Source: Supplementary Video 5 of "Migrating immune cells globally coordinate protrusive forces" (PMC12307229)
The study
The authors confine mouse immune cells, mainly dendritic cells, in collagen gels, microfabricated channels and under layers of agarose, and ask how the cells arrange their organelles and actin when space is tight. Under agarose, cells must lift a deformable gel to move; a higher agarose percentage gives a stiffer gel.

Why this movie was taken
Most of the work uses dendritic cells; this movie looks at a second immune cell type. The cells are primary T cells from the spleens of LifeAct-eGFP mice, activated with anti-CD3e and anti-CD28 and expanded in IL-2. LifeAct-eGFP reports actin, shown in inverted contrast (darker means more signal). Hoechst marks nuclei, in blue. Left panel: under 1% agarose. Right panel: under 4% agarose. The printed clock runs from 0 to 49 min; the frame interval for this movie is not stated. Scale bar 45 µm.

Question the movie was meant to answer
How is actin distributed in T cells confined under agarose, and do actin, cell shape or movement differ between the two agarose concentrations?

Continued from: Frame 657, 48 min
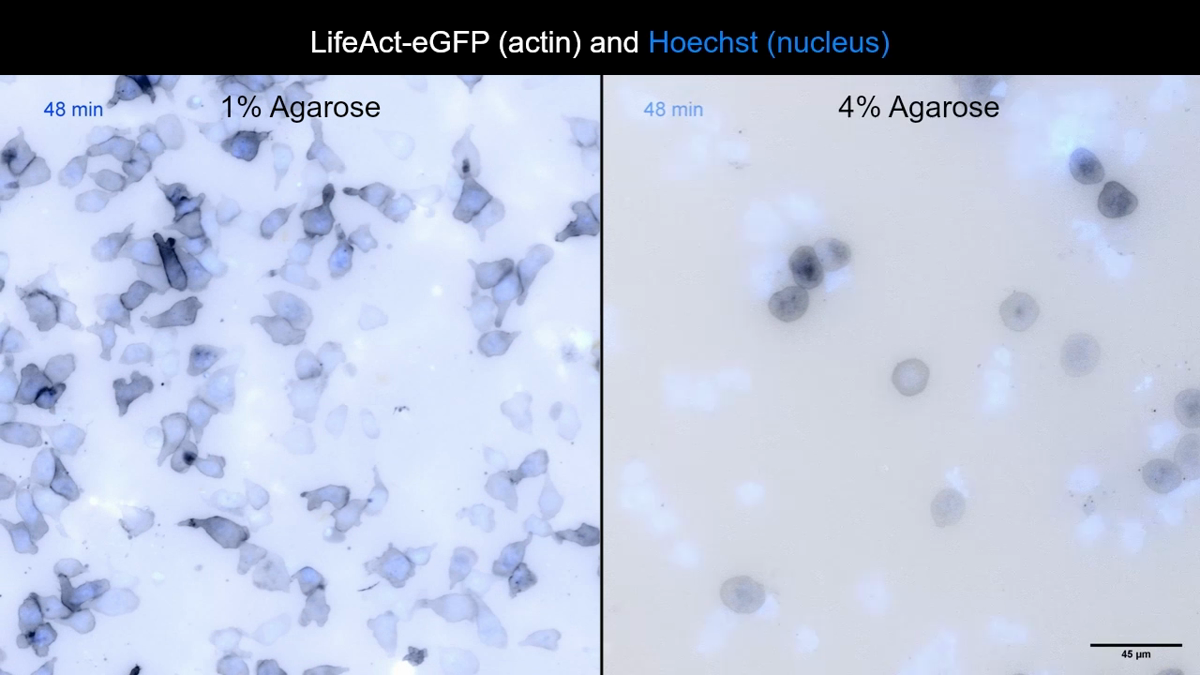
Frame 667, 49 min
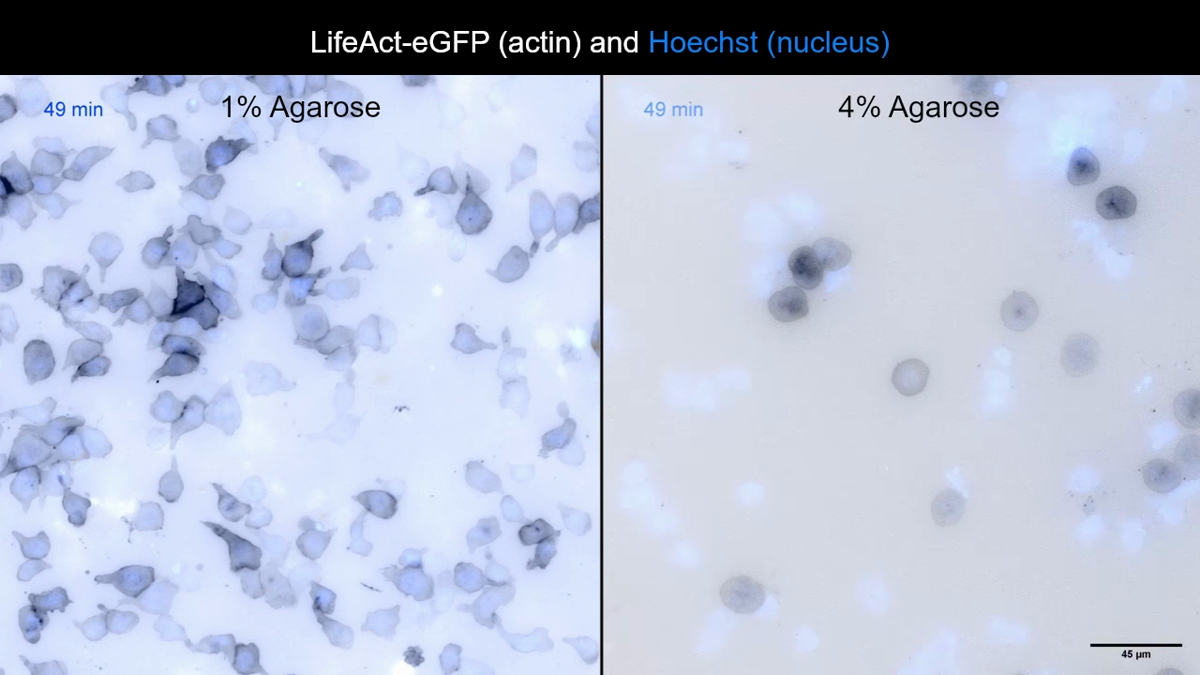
Under soft gel, the T cells keep turning an actin-rich rear into forward movement, then stall or deform where they meet others. The intensely LifeAct-labelled rod near the upper cluster advances its front about half a body length with its knob trailing. As its front reaches a neighbour, the rear catches up, the knob shrinks and the cell broadens into a triangle with LifeAct sharpest along the contact, probably from compression, adhesion or overlap. Below it, a ragged cell grows a tail and crawls roughly a body length into a paler one, while another keeps its actin-rich tail behind it throughout. A dark focus between two other cells vanishes as they separate, so it depended on that contact.

Under stiff gel, the lower cell of the mobile pair rounds up and the trio's paler member becomes more oval, without travel. The trio's middle cell keeps its dark core, whereas one isolated cell is still a motionless ring without central actin. Late in the recording, soft gel permits polarised crawling with rear and contact actin, whereas stiff gel holds mostly round, stationary cells, most of them with central actin; whether that actin pushes on the gel remains untested here.

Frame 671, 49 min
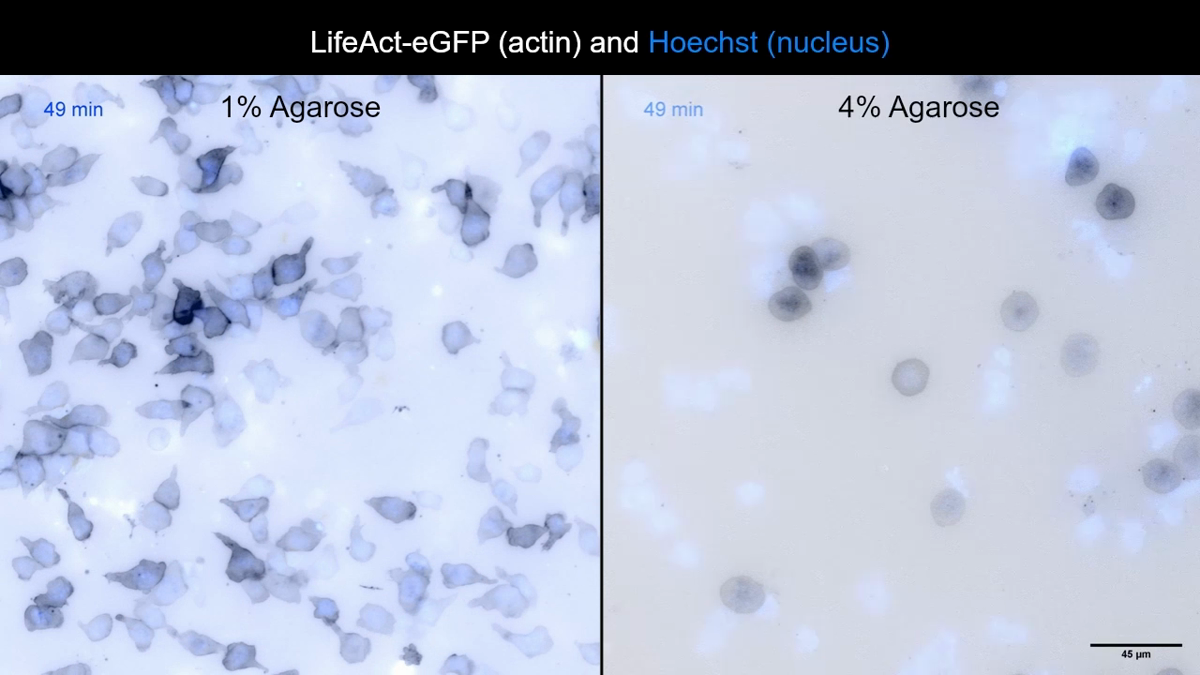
Under soft gel, the T cells keep reshaping as they press against and leave neighbours. The intensely LifeAct-labelled triangular cell near the upper cluster narrows to a compact block with little travel, and its darkest zone moves to the lower end as its neighbour turns partly away. This is probably local cortical contraction or resisted detachment, though residual overlap may add signal. Just above, another strongly labelled cell stretches into a bent spindle across a pale cell, its nucleus elongating with it, so cell and nucleus probably deform together to fit over or past the obstacle. To the right, a cell crawls into the tail of another and LifeAct intensifies where they meet. Lower down, a long-tailed cell shortens as its body broadens, consistent with rear retraction.

Under stiff gel, the cells show no clear travel and only slight changes in outline. The trio's middle cell keeps its dark core, so the contrast in shape and movement persists.

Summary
Activated T cells move by amoeboid crawling, in which actin and cortical contraction shape the cell while the nucleus is carried through whatever space the gel yields. Under 1% agarose, most cells stayed polarised and crawled throughout, the faster ones covering about a body length (20 µm) per minute, with nuclei in broad bodies and tapered tails behind. LifeAct marked the cortex, many tails (probably uropods) and contacts. Cells paused, rebuilt an actin-rich rear and set off again (26–38, 44–48 min), while clusters formed and dispersed within minutes. One image at 1 min is out of sequence; the same cells continue across it.

Under 4% agarose, LifeAct-positive cells stayed mostly round and nearly stationary, many with central LifeAct; five isolated cells moved at most about 1.5 µm net in 49 min. The trio's middle cell condensed its pool (17, 21, 25 min) and loosened it between (19, 23 min) with little outline change. In a mobile pair, one cell moved about 18 µm in all, and the other rocked back and forth by about 10 µm, without sustained migration. One isolated cell lost its central actin between about 28 and 38 min, became a LifeAct ring and stopped moving.

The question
Partly answered. Isolated cells were elongated under 1% agarose (about 20 by 13 µm) but wide and round under 4% (about 21 by 19 µm), consistent with flattening, and only the former migrated. Actin distribution also differs: the centre-to-edge LifeAct ratio was about 0.5–1.0 in soft gel and 1.25–1.5 in stiff gel, depending on how much the Hoechst overlay contributes. Central puncta also occur under 1%, and not every stiff-gel cell has a pool. Thickness, overlap, reporter level and separate display scaling affect LifeAct intensity. One field per condition, few stiff-gel cells and many probably dead nuclei prevent attributing everything to stiffness. Pushing was not measured.

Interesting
1. Central actin in the trio's middle cell assembles and disperses within minutes, independently of neighbours, but irregularly: three strong peaks at 17–25 min, weaker ones later, no steady period. In confined neutrophils a central, WASP- and Cdc42-dependent actin network pushes neighbours apart [PMC12889812], so this could be assembly against load. I am fairly confident of the turnover, not of its function. Test with confocal stacks, a membrane marker, Arp2/3 or WASp inhibition, and gel-displacement measurements.

2. In the isolated cell, the centre faded while outline and size held and the rim did not fade, so its central signal was neither thickness alone nor lost by bleaching. Loss of the pool coincided with loss of all movement; death is a simple explanation. Test with a viability dye and longer recordings of many cells.

3. In one soft-gel cell, a LifeAct knob appeared before elongation and movement (46–48 min), so rear assembly may help restart polarity. Rho signalling is needed for rear detachment in T cells [PMC2808253], but in this study's dendritic cells under 0.5% agarose the central pool itself can lie behind the nucleus, so some rear foci may be that pool, and others debris. Confidence is moderate. Test with a myosin II reporter, nuclear position and ROCK inhibition.

4. Soft-gel cells repeatedly formed files and short-lived clusters. They could be reusing paths opened in the gel, adhering weakly, or simply crowded. Test by comparing tracks with randomised ones, imaging beads in the gel, blocking LFA-1 and varying cell density.

